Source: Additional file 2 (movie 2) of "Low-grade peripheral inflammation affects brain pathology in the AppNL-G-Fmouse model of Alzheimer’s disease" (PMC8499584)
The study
The authors use low-dose LPS injections in wild-type mice and App NL-G-F knock-in mice (an Alzheimer's disease model) to study peripheral inflammation and the brain. They also use cultured cells to test the inflammatory cytokine IL-1β.

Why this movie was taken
It is one of three live-imaging movies of primary mouse cortical neurons, prepared from E16-E18 embryos. Here the culture was treated with PBS (no IL-1β) for 5 h, then given oligomers of human-sequence amyloid-beta 1-42 labelled with HiLyte Fluor 488, and followed for 24 h. The companion movies show PBS without amyloid-beta, and IL-1β followed by amyloid-beta. Grey is the transmitted-light image of the cells; green is the labelled amyloid-beta. There is one panel, labelled "PBS/Abeta". The printed clock runs from 0 to 1440 min over 97 frames, which works out at about 15 min per frame. Scale bar 20 µm.

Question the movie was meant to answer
Over 24 h, what do the shape of the neurons and the amount and location of the green amyloid-beta signal do, if anything?

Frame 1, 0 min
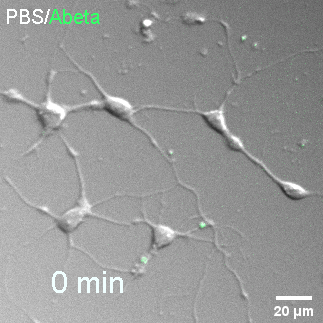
These are embryonic mouse cortical neurons rebuilding a sparse network in culture. Six or so cell bodies, smooth and bright-edged in transmitted light, send out thin processes that branch and meet those of their neighbours. Motors running on microtubules supply these neurites with membrane and organelles, actin drives their growing tips, and ion pumping holds cell volume steady, so intact processes and firm somata are a fair sign of health.

The culture has just received HiLyte-labelled amyloid-beta 1-42 oligomers. In other work, such oligomers bind neuronal membranes, enter by endocytosis and collect in endosomes and lysosomes, where they resist degradation; they can also aggregate outside cells and damage synapses and neurites. Because PBS replaced IL-1β beforehand, this movie shows how neurons handle amyloid-beta without that cytokine priming.

At the start, the neurons look viable, with continuous neurites and no widespread beading. The cell bodies carry no clear amyloid-beta signal. The label sits in a handful of puncta, some beside neurites or near a soma, others on debris away from cells. These are probably clumps of many oligomers that have settled or stuck to surfaces; single oligomers are too small to resolve, and this view cannot separate bound from internalised peptide.

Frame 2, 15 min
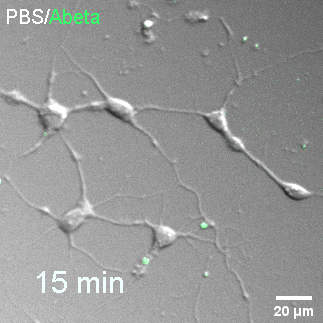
Labelled amyloid-beta is still settling onto the culture and exchanging with it, while the neurons keep remodelling their finest processes. A punctum that was barely detectable strengthens at the base of the upper-left neuron, a new one appears beside a thin neurite below the central junction, and one that sat on the long neurite is gone. Clumps probably drift down from the medium and stick or detach; 15 min sampling cannot exclude transport along a neurite. The two largest clumps, near the lower neuron and the junction, hold their places, which suggests firm attachment, and no soma shows diffuse or clustered label.

The thin branch from the lower-left neuron no longer visibly reaches the long neurite, and the upper-left neuron has lost a fine side link. Meanwhile, the process between the two lower neurons now looks continuous. Growing neurites commonly test and withdraw contacts through actin turnover, so this is probably normal exploration. Somata and main neurites stay intact, with no sign of early toxicity.

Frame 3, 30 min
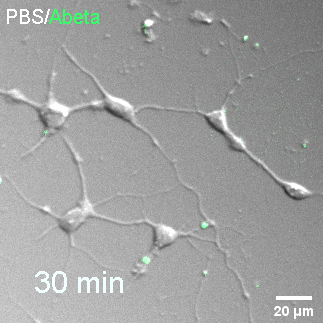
The neurons are still making and dropping fine contacts, and little more amyloid-beta has settled on them, but debris has begun to take up label. The clump of cell debris near the top, bare at 0 min, now carries its first clear label. Debris has no endocytosis, so the peptide must be sticking to it, perhaps to exposed membrane or protein; binding alone can evidently concentrate it faster here than neurons do.

The lower-left neuron's thin branch reaches the long neurite again, so its apparent loss at 15 min was either a brief retraction or a thin tip lost from focus. This neuron also shows a clearer thin process on its outer side. Minutes-scale change of this kind fits actin-driven exploration; whether any contact becomes a synapse cannot be seen here.

The amyloid-beta clumps at the upper-left neuron's base and on the thin neurite below the junction have stayed put, suggesting attachment rather than passing drift. One new punctum sits away from cells, probably freshly settled. No soma has gained clear label, and the firm somata and continuous main neurites show no early toxicity.

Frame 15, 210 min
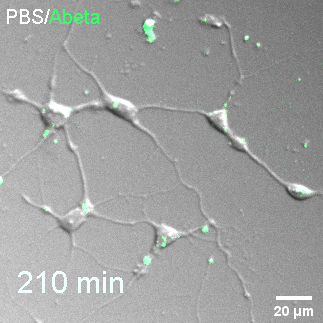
The neurons have begun to accumulate amyloid-beta. The lower-central soma carries clear puncta by 120 min, most others follow by about 150–180 min, and several somata now hold clusters, often beside the base of a main neurite. This delay and clustering fit endocytosis followed by delivery to endosomes and lysosomes near the nucleus, though peptide gathering on the membrane would look similar in this view. At the upper-left neuron, puncta along the lower process appear progressively nearer the soma as the cluster at its base grows, possibly by retrograde transport. The debris near the top has also become heavily labelled, so passive binding continues too.

The network keeps rewiring. That lower process lengthens, briefly bends toward the lower-left neuron's process near 150 min, then reaches the clump at the field edge, while the lower-left neuron's process shortens. The clump below the junction shifts several micrometres along with its thin neurite, so it is not fixed to the substrate. Somata and main neurites remain intact: accumulation so far comes without visible degeneration.

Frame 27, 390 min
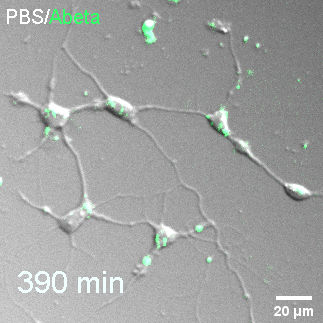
Amyloid-beta keeps building up in the neurons. The right-hand triangular neuron and the two upper neurons gain more puncta across their somata, while the lower-central neuron's puncta merge into larger patches on one side. The patches change shape between samples, as moving, fusing endosomes or lysosomes would, though clustering on the membrane remains possible. Loading is uneven: the lower-left neuron's label stays mostly at one neurite base, and the far-right neuron has little. Neurites carry only scattered puncta.

The junction clump travels about 7 µm toward the lower-central soma between 315 and 375 min, then returns more than half of that distance by 390. It rides a fine neurite throughout, so a pull that is then released by an elastic, tense process fits better than steady transport.

The lower-central neuron sends a new fine process toward the cross-branch from about 270 min; the branch kinks toward it at 360 min, suggesting contact under tension. Meanwhile, the upper-left neuron's lower process withdraws, leaving the edge clump behind, and the lower-left neuron's process shortens. Because growth accompanies these retractions and main neurites remain continuous, they look more like remodelling than degeneration.

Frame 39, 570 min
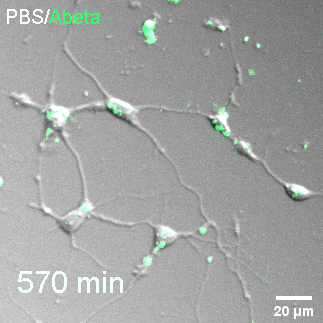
Two neurons begin to collapse while amyloid-beta is still clustered in their somata. The triangular neuron's soma contracts abruptly between 510 and 525 min and becomes narrower; the upper-left soma does the same between 525 and 555 min, losing its smooth lower side and turning bright and granular. Such shrinkage within one or two samples suggests actomyosin contraction or water loss in a stressed, possibly dying cell. Neither soma is covered by label yet, so here collapse does not wait for heavy loading.

The triangular neuron's puncta coarsen into large patches along one edge, as fusing endosomes and lysosomes or surface clusters would. The small spindle-shaped soma beside it and the far-right neuron carry clear label. The lower-central neuron's label shifts to its lower pole.

Neurites fail too. The upper-left neuron's lower process first regrows to the edge clump, swings to the lower-left neuron's process by about 510 min and straightens, then carries swellings by 540. The triangular neuron's upper process shows a gap near the soma and its smooth link to the upper-central neuron thins from about 555. The lower-central neuron's new link to the cross-branch fades, whereas a fine growth-cone-like process appears near the junction from about 480.

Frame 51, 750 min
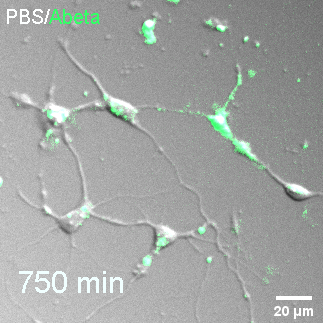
The triangular neuron completes its collapse and changes from clustered to whole-cell labelling. By 585 min its soma condenses to a small bright body beside a brief, pale bleb, and amyloid-beta covers it by about 600; the adjoining spindle-shaped soma follows by 600–615, and label then outlines nearby neurites. Because contraction began an hour before flooding, the likeliest reading is a dying cell whose plasma membrane fails and exposes internal binding sites. In other cells, apoptosis can progress to such secondary necrosis, with membrane permeabilised late [PMC8720079]. Lysosomal rupture, surface binding or autofluorescence could look similar.

After about 630 min both cells move no more than the debris does. Their link to the upper-central neuron loses about half its relief and survives as a thin strand; the upper process loses its far end while its inner part lights up as beads back to the soma.

The far-right and upper-central somata do not flood despite their neurite links, arguing for cell-specific failure. The upper-left soma stays condensed, and its link to the lower-left neuron breaks, leaving beads. The lower-left neuron's bottom process withdraws. The lower-central neuron still explores, sending a fine branch to the cross-branch near 690 min and pulling it back by 750.

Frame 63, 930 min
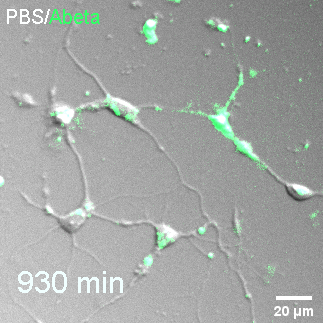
The triangular neuron and its spindle-shaped neighbour stay flooded with amyloid-beta and show no movement beyond that of debris for these three hours, which supports death while still attached rather than slow survival. Lack of fragmentation does not argue against this, since nothing here clears a corpse. The thin link to the upper-central neuron persists; a stretch of it carries no label, so the gap lies in the label rather than clearly in the neurite. Sparse label also traces part of the lost upper process's path, perhaps adhering to residual membrane.

The upper-left soma rounds into a compact granular body and pulls away from its side process, which stays behind as an isolated fragment. Its visible label falls by about half, although its bright surface may hide some. It looks like a cell dying without flooding so far.

The upper-central neuron gathers peptide into larger patches along its lower edge and still changes shape, so heavy label alone does not stop a cell. Label increases on its link to the upper-left neuron, and its outer process lengthens. The lower-left neuron's label gathers near the base of its ascending neurite, and its bottom process regrows with a fork, so the earlier withdrawal was reversible. The far-right neuron still does not flood.

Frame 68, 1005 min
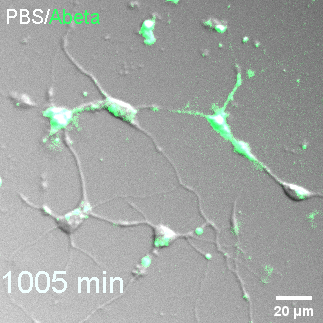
The upper-left neuron now floods with amyloid-beta, about seven hours after its soma condensed. Its visible label had been falling, then covers more than 40% of the soma area in one step at 960 min, up from about 9%, and spreads over the rest by 975–1005, including a short spur toward the labelled material below. Slow loading does not lead up to this, so a threshold event in an already collapsed cell is likelier: probably plasma-membrane failure exposing internal binding sites, although lysosomal rupture or dying-cell autofluorescence remains possible. Its soma then goes still, as the triangular neuron's did. The same order in two cells, condensation then flooding, points to flooding as a late step of dying.

The link to the upper-central neuron is more heavily labelled, yet the process descending to the lower-left neuron stays continuous and almost unlabelled; it may belong largely to the lower-left cell.

The upper-central neuron keeps its patchy label, so flooding still strikes individual cells. The lower-left neuron's clusters spread along its upper soma, consistent with endosome or lysosome movement, while the lower-central neuron extends its fine branch to about the cross-branch by 990 min. These cells therefore still grow while carrying peptide.

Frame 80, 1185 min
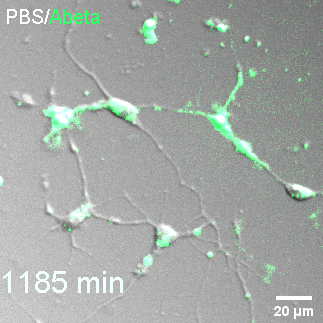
The lower-left neuron is now collapsing and pulling back its arbor while amyloid-beta spreads over part of its soma. Label grows from clusters at the ascending neurite's base into a nearly continuous patch by 1095–1125 min. From 1140 min the soma shrinks toward that pole, leaving a dark, vacuole-like lower side at 1155–1170, as its bottom fork and side processes shorten. This resembles the contraction that preceded flooding in two neighbours, so it probably marks failing cell volume control and cytoskeletal collapse rather than routine trimming. Its ascending process thins near the flooded upper-left neuron and ends in a swelling, with at most a fine strand above, yet stays continuous with the lower-left soma. That supports its belonging to the lower-left cell.

The upper-central neuron fills gradually and keeps moving, so slow loading is a different course from flooding. Sparse label now dots the bare stretch of its link to the triangular neuron.

The lower-central neuron's branch does meet and kink the cross-branch by about 1080 min, but much of the cross-branch disappears between 1170 and 1185. Its loss as the lower-left soma collapses fits withdrawal by, or degeneration of, that parent cell. The flooded cells remain still.

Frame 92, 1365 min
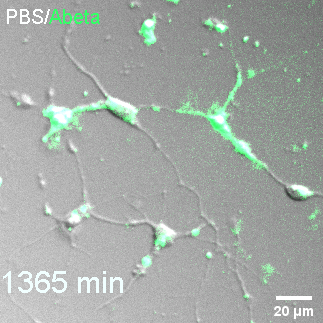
The lower-left neuron finishes collapsing: its soma condenses to a small bright body inside a fainter outline by about 1215 min and nearly stops moving from 1260, yet it does not flood. Its nearly continuous label resolves into separate clusters, and its bottom fork fades, though a fine outer process persists. This cell has probably died or is dying with its membrane still closed to the peptide, the state the upper-left soma occupied for about seven hours before it flooded.

The triangular neuron, its spindle-shaped neighbour and the upper-left neuron stay flooded and still. A granular fringe widens beside the triangular neuron's link to the upper-central cell, probably peptide collecting on fine membrane remnants or substrate rather than inside the neurite.

On the link between the two lower neurons, a labelled swelling creeps about 9 µm toward the lower-central cell over 3 h, too slow for uninterrupted motor transport; stop-and-go movement or passive pulling as its partner collapses is possible.

The lower-central neuron's upper branch shortens after a brief swelling, and its fine right-hand contacts thin. It still changes shape, as do the upper-central and far-right cells. The far-right neuron's label grows, partly alongside rising background haze, but stays on one side. The long neurite remains continuous.

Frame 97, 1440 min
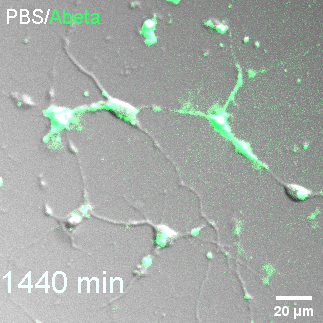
The neurons end the day in a near-steady state: no further cell floods with amyloid-beta, but they now divide into still cells and moving ones. The triangular, spindle-shaped and upper-left cells change no more than debris does, and the condensed lower-left soma is nearly as still, although it keeps discrete clusters. The upper-central, lower-central and far-right neurons still change shape between samples, so they are probably alive. The upper-central cell does so with label over nearly half its area, which shows that peptide load alone does not decide a neuron's state here.

The far-right neuron confines its label to one side of the soma, as endosomal or lysosomal storage would, though membrane clustering is not excluded. The lower-left neuron's fine outer process becomes fainter, and the link between the spindle-shaped cell and the far-right neuron looks thinner.

The triangular neuron has now stayed flooded and motionless for about 14 h. A dead but attached cell fits this best; membrane failure as the route of flooding remains likely but untested, since no viability dye is present.

Over 24 h without IL-1β, amyloid-beta builds up mainly on or in somata, unevenly, while several cells collapse. Whether the peptide causes those losses needs the amyloid-free control.

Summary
Embryonic cortical neurons extend neurites that test, hold and drop contacts through cytoskeletal turnover. Here they do this while amyloid-beta oligomers settle and collect on or in them. At 0 min the somata are unlabelled; debris binds peptide from 30 min, before any neuron. By about 150–210 min most somata carry puncta, as expected from endocytosis and lysosomal storage, which live imaging has shown for such oligomers in hippocampal neurons [PMC7658065], though surface clusters could look similar.

The cells then diverge. The triangular soma contracts at 510–525 min and floods with label by 600, with its spindle-shaped neighbour by 600–615. The upper-left soma condenses at 525–555, loses visible label, and floods only at 960–975. The lower-left soma collapses between about 1140 and 1215 and does not flood. All four then become still or nearly so, probably dead or dying but attached. The upper-central neuron fills gradually, and the lower-central and far-right neurons keep localised label; these three still move at 1440 min. The cross-branch is largely gone by 1185 and the descending process no longer visibly reaches the upper-left soma.

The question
Amyloid-beta increases markedly over 24 h, from a few mostly extracellular puncta (0 min) to somatic puncta (210 min), then whole-soma and neurite label in some cells (750, 1005 and 1440 min). It stays concentrated on or in somata, with lesser deposits on neurites, debris and substrate. Neuronal shape worsens in about half the cells: three somata visibly condense, their arbors bead, break or retract, and fine contacts are lost, while other somata and the long neurite persist.

The movie answers clearly for signal amount, location and shape. It cannot separate internal from surface peptide or prove death. In the companion amyloid-free field, five followed somata keep moving and none condenses to a still body, which favours a role for amyloid-beta. With IL-1β first, one soma condenses at about 525 min, floods at about 885 and then goes still. One small field each cannot establish cause or show that IL-1β changes the outcome.

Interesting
1. Collapse comes before flooding: about an hour earlier in the triangular neuron, seven in the upper-left one and six in a cell of the IL-1β field. Flooding is therefore probably a late step, membrane failure in a dying cell, not how the toxic dose arrives. I am confident of the order and moderately so of the meaning. Propidium iodide, a caspase reporter and a lysosomal-rupture reporter in the same cells would test it.

2. Debris is labelled from 30 min, hours before any soma floods, so non-living material binds amyloid-beta avidly. Much of the late rise in total signal may thus report dead cells rather than uptake. The early labelling is clear; the inference is tentative. Adding labelled amyloid-beta or scrambled peptide to deliberately killed neurons, and scoring uptake only in dye-excluding cells, would test it.

3. Label load does not predict fate: the lower-left neuron collapses with only discrete clusters, whereas the upper-central neuron carries label over nearly half its area and still moves. Toxicity may depend on where the peptide sits, on lost partners, or on differences between cells. I am fairly sure of the mismatch in these few cells. Per-cell tracking of load, calcium and viability in many fields would test it.

